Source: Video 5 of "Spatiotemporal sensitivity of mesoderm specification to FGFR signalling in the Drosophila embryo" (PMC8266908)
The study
The authors built Opto-htl, a version of the Drosophila FGF receptor Heartless that is switched on by 488 nm blue light. They express it in the mesoderm of living embryos and vary the strength, place and time of illumination to study what the receptor does in heart and muscle development.

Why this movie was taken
It is a control. The embryo carries hand::GFP but no Opto-htl, so it serves as a reference for embryos that carry the tool. It was filmed on a light-sheet microscope with 488 nm light; this is the lateral view, and a companion movie shows the same embryo dorsally. Green is hand::GFP, which the paper says is expressed from stage 13 onwards in all heart cells and the adjacent visceral mesoderm. Single panel. Filming runs to about stage 16; the frame interval is not stated. A scale bar (lower left) and clock (lower right) are printed but too small to read with confidence.

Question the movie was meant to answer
Where are the GFP-positive heart cells in a control embryo, and how do their position and arrangement change over time, if at all?

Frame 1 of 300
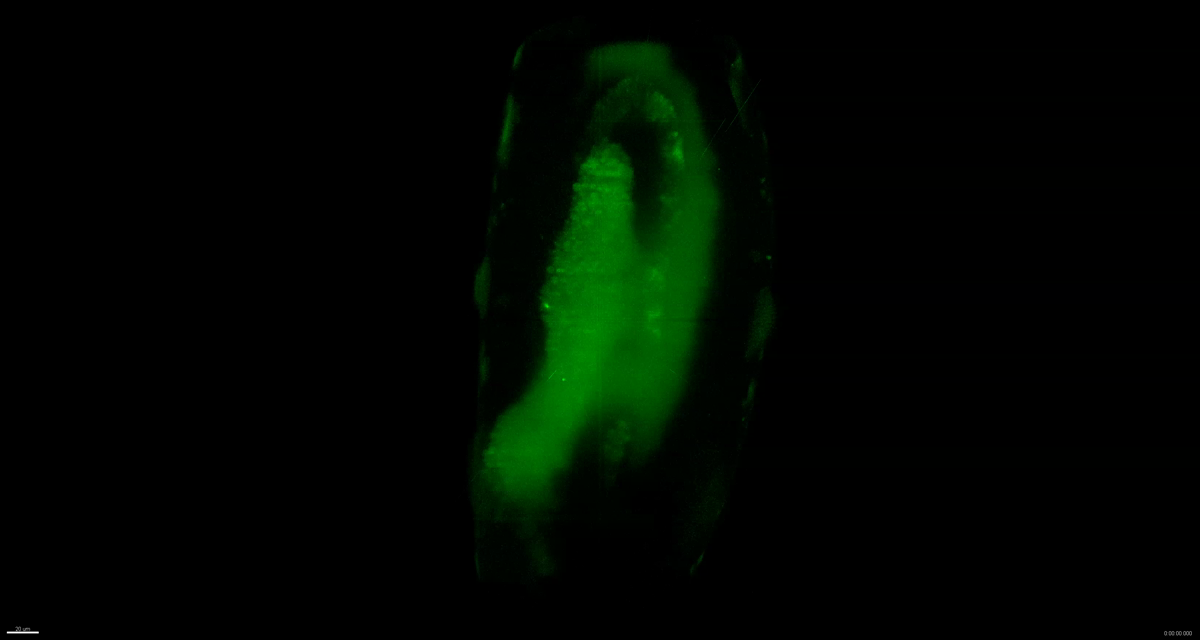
Heart formation in the Drosophila embryo begins with mesoderm that spreads dorsally beneath the ectoderm, a step that other work shows depends on the FGF receptor Heartless. Mesoderm reaching the dorsal edge receives ectodermal Dpp and Wingless and, through Tinman and other factors, forms cardiac precursors; Heartless signalling also helps specify some of them. They normally form two rows of cardioblasts flanked by pericardial cells. The rows move to the dorsal midline while the epidermis closes over the yolk, but other work shows that cardioblasts migrate independently of the leading-edge epidermis (reviewed in PMC11698496). There they meet and form a tube. This embryo lacks Opto-htl, so it tests where the cells go under blue light with only the native receptor acting.

The embryo is probably still before or around germ-band retraction, with heart rows not yet recognisable. The elongated mass, granular along one limb and hooked around one end of the embryo, is most likely yolk, which autofluoresces under 488 nm light, rather than hand::GFP in heart cells. The hook probably marks the posterior, where the germ band folds. Nested inside it is a fainter, cellular arch with a few brighter clusters. These are probably visceral mesoderm, since hand reporters are already on in circular gut-muscle progenitors at stage 11 (PMC1891290), although haemocytes or autofluorescent cells remain possible.

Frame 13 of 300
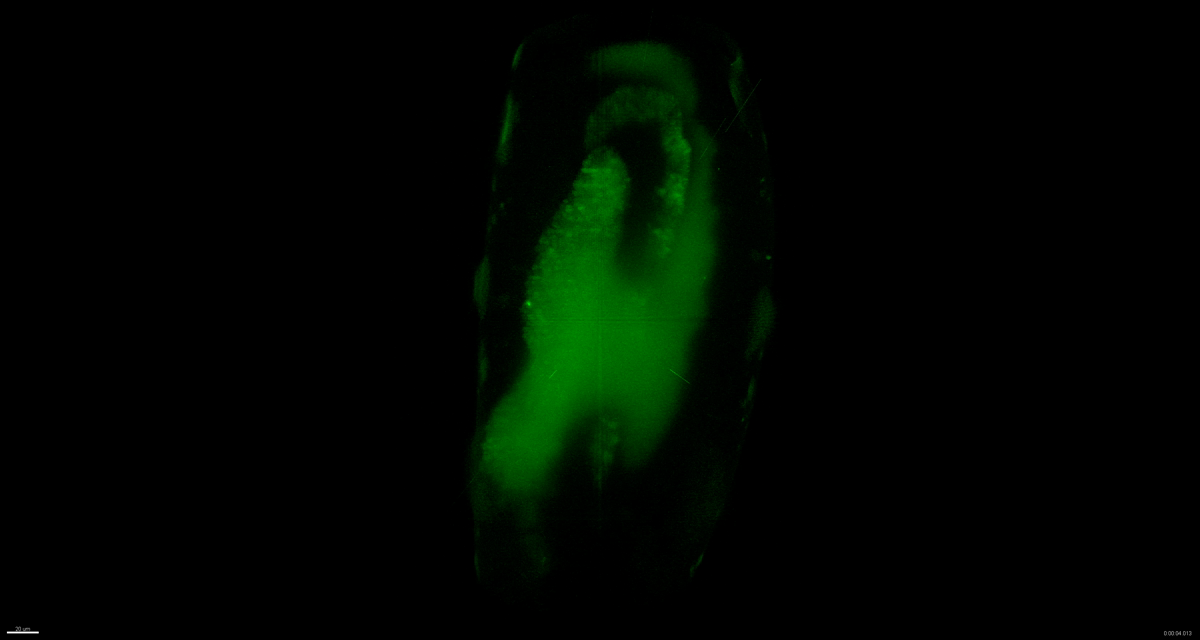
The internal tissues and yolk are rearranging, most simply as germ-band retraction with the gut primordia shifting beneath it, and no heart row is yet recognisable. At the presumed posterior end, brighter cells that began near the bend now form a longer strand along the far inner limb, reaching toward the middle of the embryo. Patches along this strand advance progressively, by roughly 25 to 30 µm, which fits tissue being carried around the bend. Forward migration along the gut or rising reporter expression could also contribute. Its position deep beside the yolk suggests visceral mesoderm more than cardioblasts.

The yolk yields as these tissues move: the cleft between its limbs deepens and its granular side, probably dorsal, bulges outward. Clusters near mid-trunk fade into the yolk glow, so they may have moved deeper rather than lost expression. The inner arch separates further from the yolk and its cellular texture becomes clearer.

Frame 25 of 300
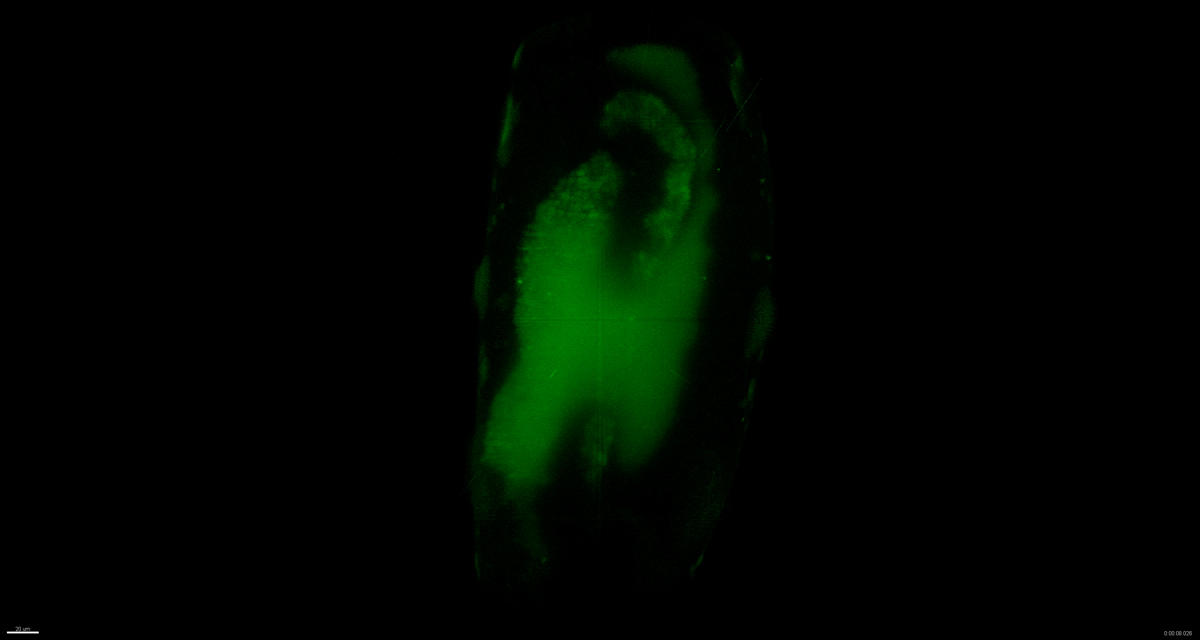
The posterior tissues keep moving around the yolk, which fits ongoing germ-band retraction with the gut primordia elongating inside it. The arched tissue at the presumed posterior end shifts away from the presumed dorsal side and thickens, and its bend now runs into the inner strand as one broad, curved band. Patches in the strand still advance, about as far as in the previous interval, while blending into this band without brightening. Tissue rearrangement or a change in depth therefore explains the change better than a surge of hand::GFP.

The strand's leading end moves less than the patches behind it and now meets the yolk at the base of the cleft. It could be posterior midgut with its visceral mesoderm: in stage 12 embryos, the two midgut primordia extend toward each other. The fainter cells in the opposite cleft, which barely move, may be the anterior counterpart. The yolk's posterior tip blunts and its dorsal side swells a little, as displaced yolk would. No cardioblast row has appeared, consistent with an embryo still before stage 13.

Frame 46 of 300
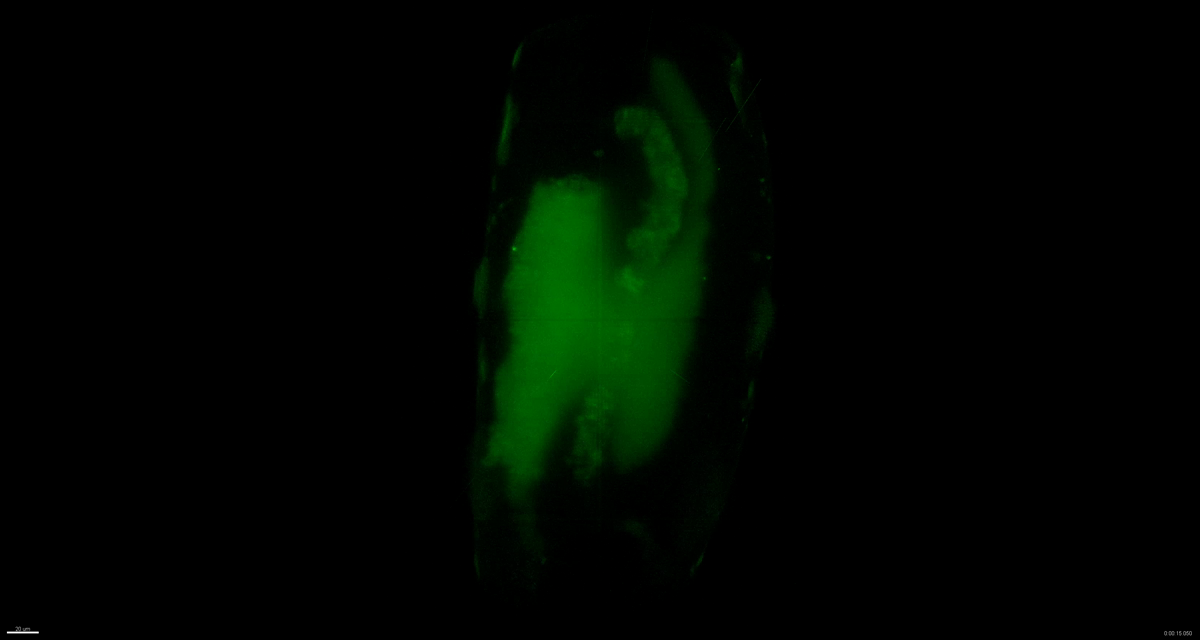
The midgut primordia are probably extending toward each other as the yolk withdraws from the presumed posterior end. Ahead of the arched strand, cells that were a faint fringe at the base of the cleft become a distinct, brighter cluster and shift slightly toward mid-embryo. In the opposite cleft, the presumed anterior counterpart sharpens and its near end reaches farther into the yolk, though a gap remains. Rising hand::GFP in trunk visceral mesoderm could explain the brightening, but thinning or displacement of the yolk over these cells would also expose them. Caudal visceral mesoderm, which other work shows migrates forward along the gut with help from Heartless, is a weaker candidate, because it forms longitudinal gut muscle whereas hand marks the circular muscle (PMC1891290).

The dorsal yolk limb retreats steadily and loses most of its granular tip, while the outer limb narrows. Non-fluorescent tissue, perhaps hindgut and the retracting tail, probably fills the space. The arch straightens. No cardioblast row is recognisable yet.

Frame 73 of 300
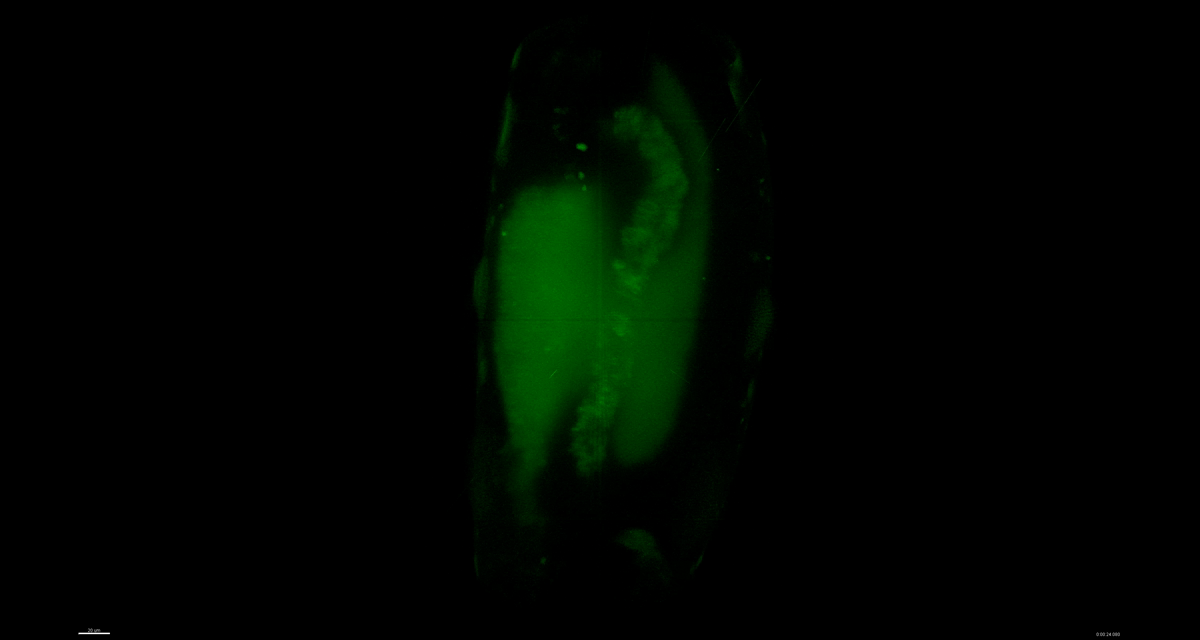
The trunk visceral mesoderm is becoming visible along the midgut between its two primordia, probably near stage 13. The gap seen earlier now holds a broken chain of cells: faint patches between the yolk limbs sharpen nearly in place, and the anterior strand brightens and reaches backward toward them. The posterior leading cluster stays almost still, so mass forward migration explains little here. Rising hand::GFP fits better, although yolk parting over the cells could also expose them.

The dorsal yolk limb spreads toward the presumed dorsal side and its ragged edge smooths, while its posterior retreat nearly stops, as expected when germ-band retraction is ending. Beyond its posterior end, several bright cells appear, the strongest growing from a faint spot and drifting slightly dorsally. They could be the first cardiac or pericardial cells expressing the reporter, but haemocytes remain possible. Tissue near the presumed head also brightens. A continuous heart row is still not recognisable.

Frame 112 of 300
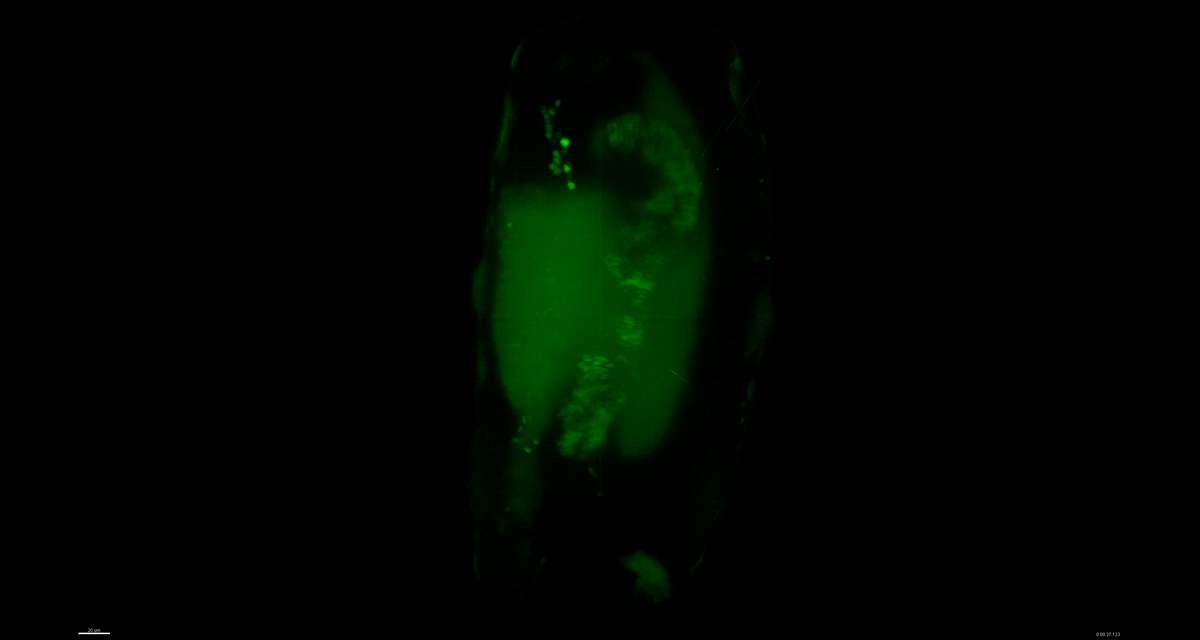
Heart precursors are probably switching on hand::GFP at both ends of the dorsal yolk, which supports about stage 13 and favours a cardiac origin for the bright posterior cells over haemocytes. Behind the yolk, those few cells steadily brighten and gain neighbours, becoming a short, irregular chain that shifts slightly dorsally, the direction in which cardioblasts migrate. A fainter cluster emerges later beside the yolk's anterior end; it could be the anterior heart or the lymph gland, which other work shows also expresses Hand. The row may continue between them, hidden by yolk glow, but that is not shown.

The visceral mesoderm stays broken along the trunk. The anterior group widens and resolves into short streaks running across the gut axis, while gaps open around the mid-trunk clusters. The posterior arch bows outward around a dark core, perhaps hindgut, and its forward part dims. Visceral muscle cells are probably elongating dorsoventrally around the midgut and yolk, as circular muscle precursors do at about this age (PMC10508689), although changes in depth could contribute.

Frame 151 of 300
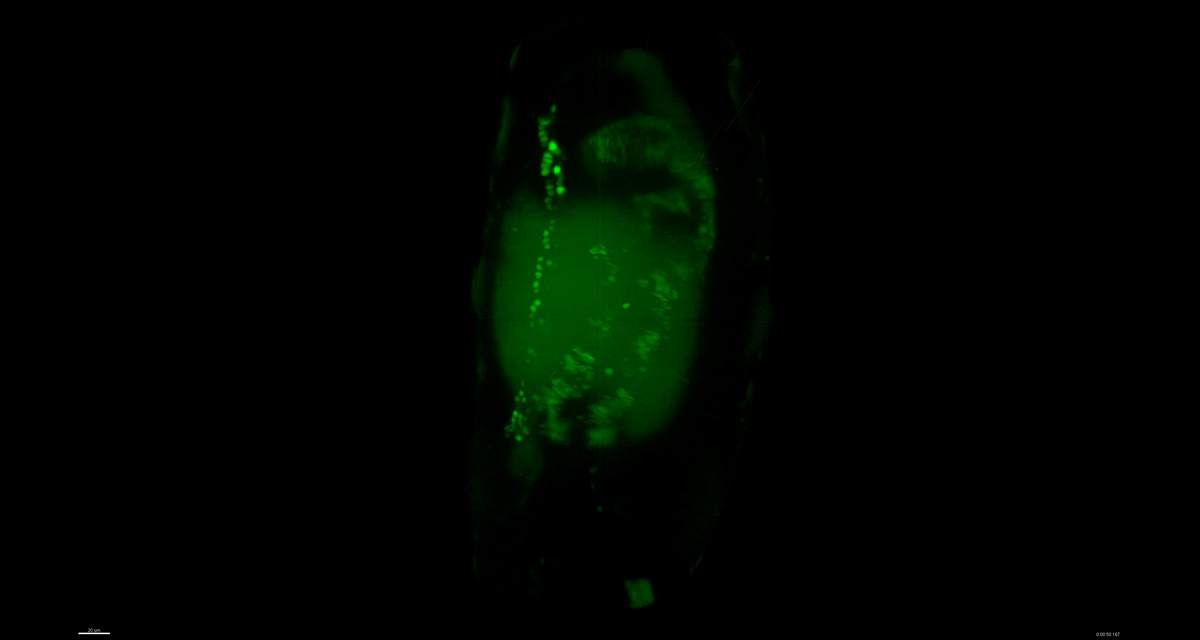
The heart precursors now form a recognisable row along the dorsal flank, probably at about stage 13 to 14, which confirms that the earlier posterior and anterior clusters are ends of one structure. Mid-trunk cells emerge first as faint dots over the yolk, then brighten nearly in place and gain neighbours until a mostly single-file row reaches the posterior chain. Its anterior stretch remains faint and gapped. Rising hand::GFP explains this better than migration along the row, though a cell moving closer to the surface would also brighten. The posterior chain drifts dorsally by several micrometres. Active cardioblast migration is the likeliest driver, since other work finds that these cells advance independently of the epidermal edge (PMC11698496); the opposite row is not clearly visible here.

The midgut is probably enclosing the yolk, whose two limbs merge as the cleft fills. Its visceral mesoderm spreads apart: mid-trunk clusters shift ventrally, other cells appear on their dorsal side, and the anterior group parts around a dark core, perhaps midgut or foregut tissue. The bright tissue in the head condenses and moves toward the anterior tip; its identity is unclear.

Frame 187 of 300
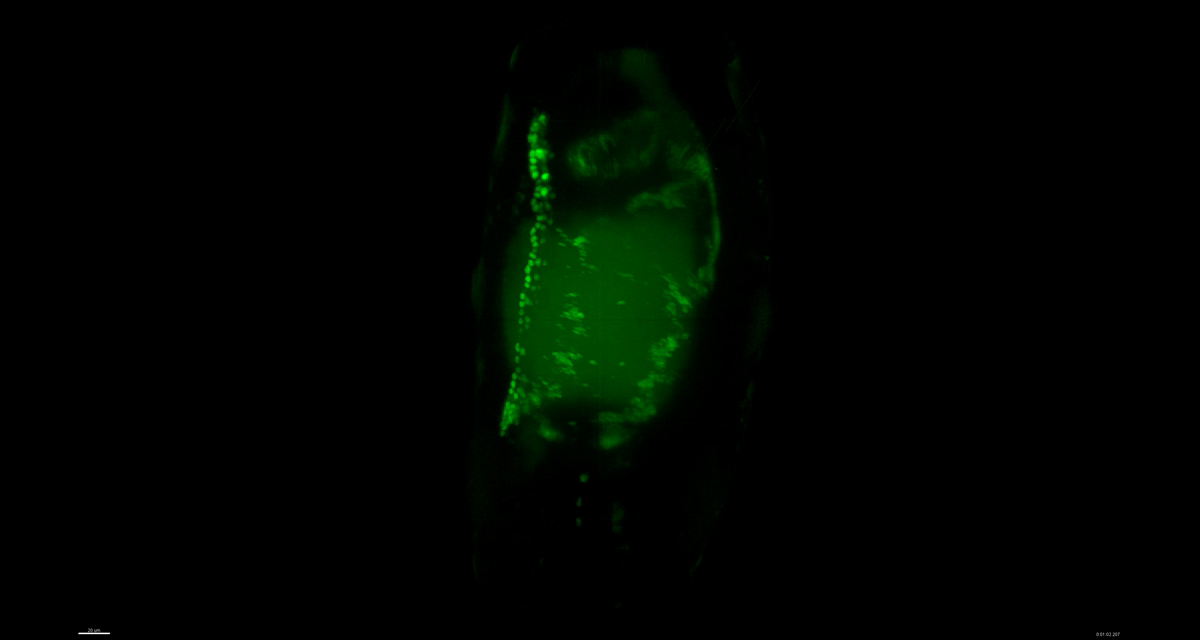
The heart precursors are being assembled into a nearly continuous row that advances toward the dorsal midline, probably at stage 14 to 15. Mid-trunk cells brighten and their gaps fill, first over the posterior yolk and then toward the anterior, until only one small gap remains before the anterior cluster. The row also straightens and shifts about 7 µm dorsally at mid-trunk, but some 11 to 13 µm of yolk still bulges beyond it. The cells appear to keep their order. That fits collective migration as well as passive transport, and other work finds that cardioblasts migrate independently of the closing epidermis (PMC11698496). The posterior part becomes two or more cells wide with mixed cell sizes, probably because pericardial cells lie beside cardioblasts. Faint cells also appear separately on its dorsal side, probably the opposite row coming into view. The anterior cluster compacts into a tapered group, perhaps anterior aorta with lymph gland.

Visceral mesoderm gathers into a ventral band along the yolk margin and a patchier dorsal band, their streaks mostly running across the gut axis. This fits visceral muscle spreading around the midgut as it encloses the yolk, whose anterior end retreats slightly.

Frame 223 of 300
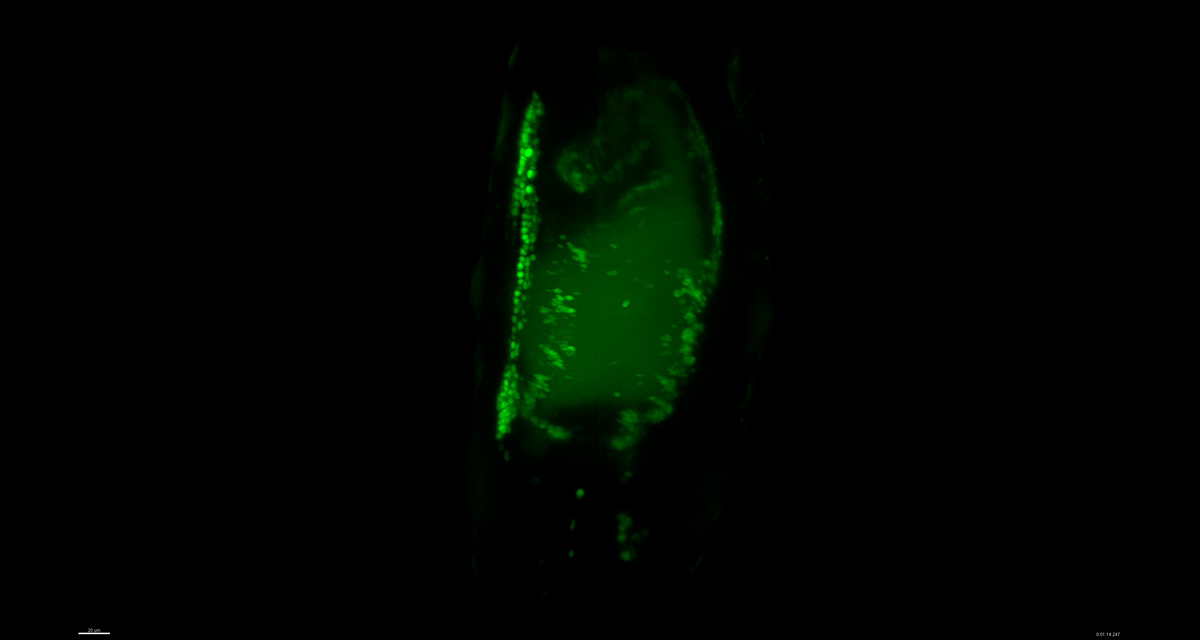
The heart rows are now coming together at the dorsal midline, probably around stage 15. The visible row straightens and shifts about 5 µm dorsally, while the yolk that bulged beyond it withdraws beneath it, as expected while the back closes. The faint cells on the dorsal side of the posterior row brighten, line up and draw alongside until two files run in parallel there. The second file is most likely the opposite row arriving over the midline, though pericardial cells could add width. A narrow dark gap persists in places, so tube closure is not shown. Mid-trunk cells close ranks, the posterior tip reaches farther back, and the anterior cluster compacts and separates from the visceral mesoderm below.

The midgut's visceral mesoderm keeps parting, one band moving dorsally and the other hugging the ventral margin, consistent with muscle wrapping the yolk. The yolk extends into the posterior ventral region, probably filling the midgut. Near the head, a deeper cluster brightens; garland nephrocytes are likely, since hand reporters mark them (PMC1891290).

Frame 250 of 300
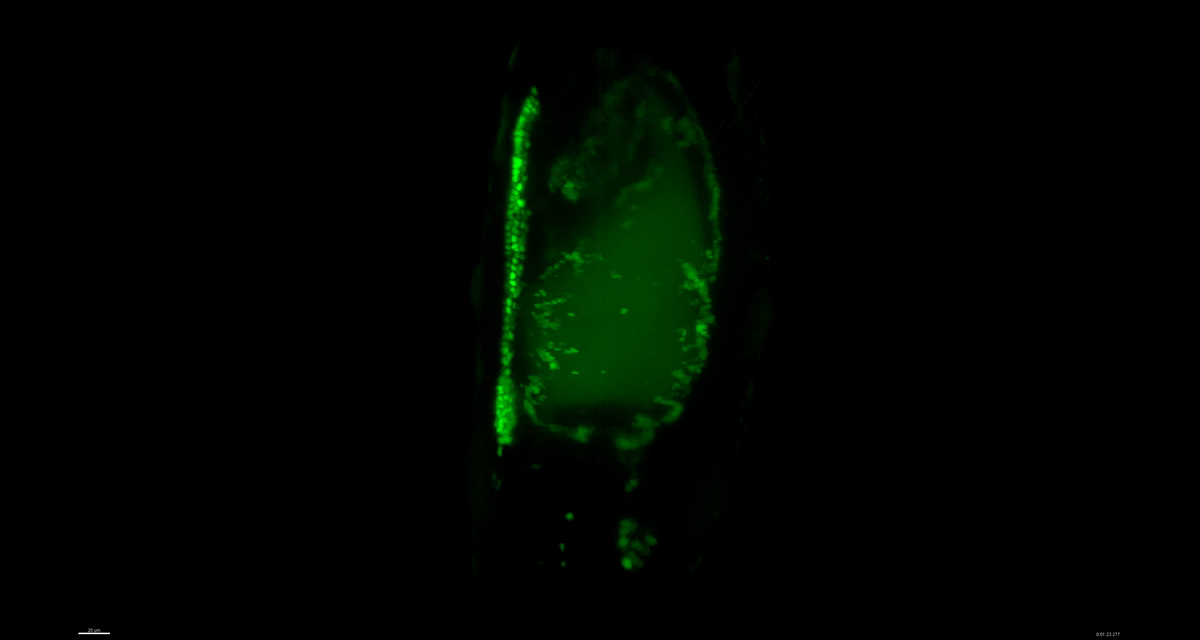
The two heart rows are probably drawing level with each other near the dorsal midline, around stage 15. The narrow dark gap between the posterior files persists at first, then becomes hard to follow as the cells form a denser, straighter strand that moves about 6 µm further dorsally. From the side this need not mean that the rows have met, because one row can hide the other. In the companion dorsal movie, which can be matched only roughly through the gut, the rows are joined at both tips but still about 20 µm apart over the posterior half as the first midgut constriction appears. The anterior group, probably aorta with lymph gland, becomes denser and extends slightly toward the head.

The midgut's visceral mesoderm draws out to the yolk margins: its dorsal band moves dorsally into a thin arc, and cells around the anterior end form a more continuous rim. Opposite bends in the dorsal and ventral bands could mark an early midgut constriction, but the yolk is not yet clearly pinched. The probable garland nephrocytes brighten and become more distinct.

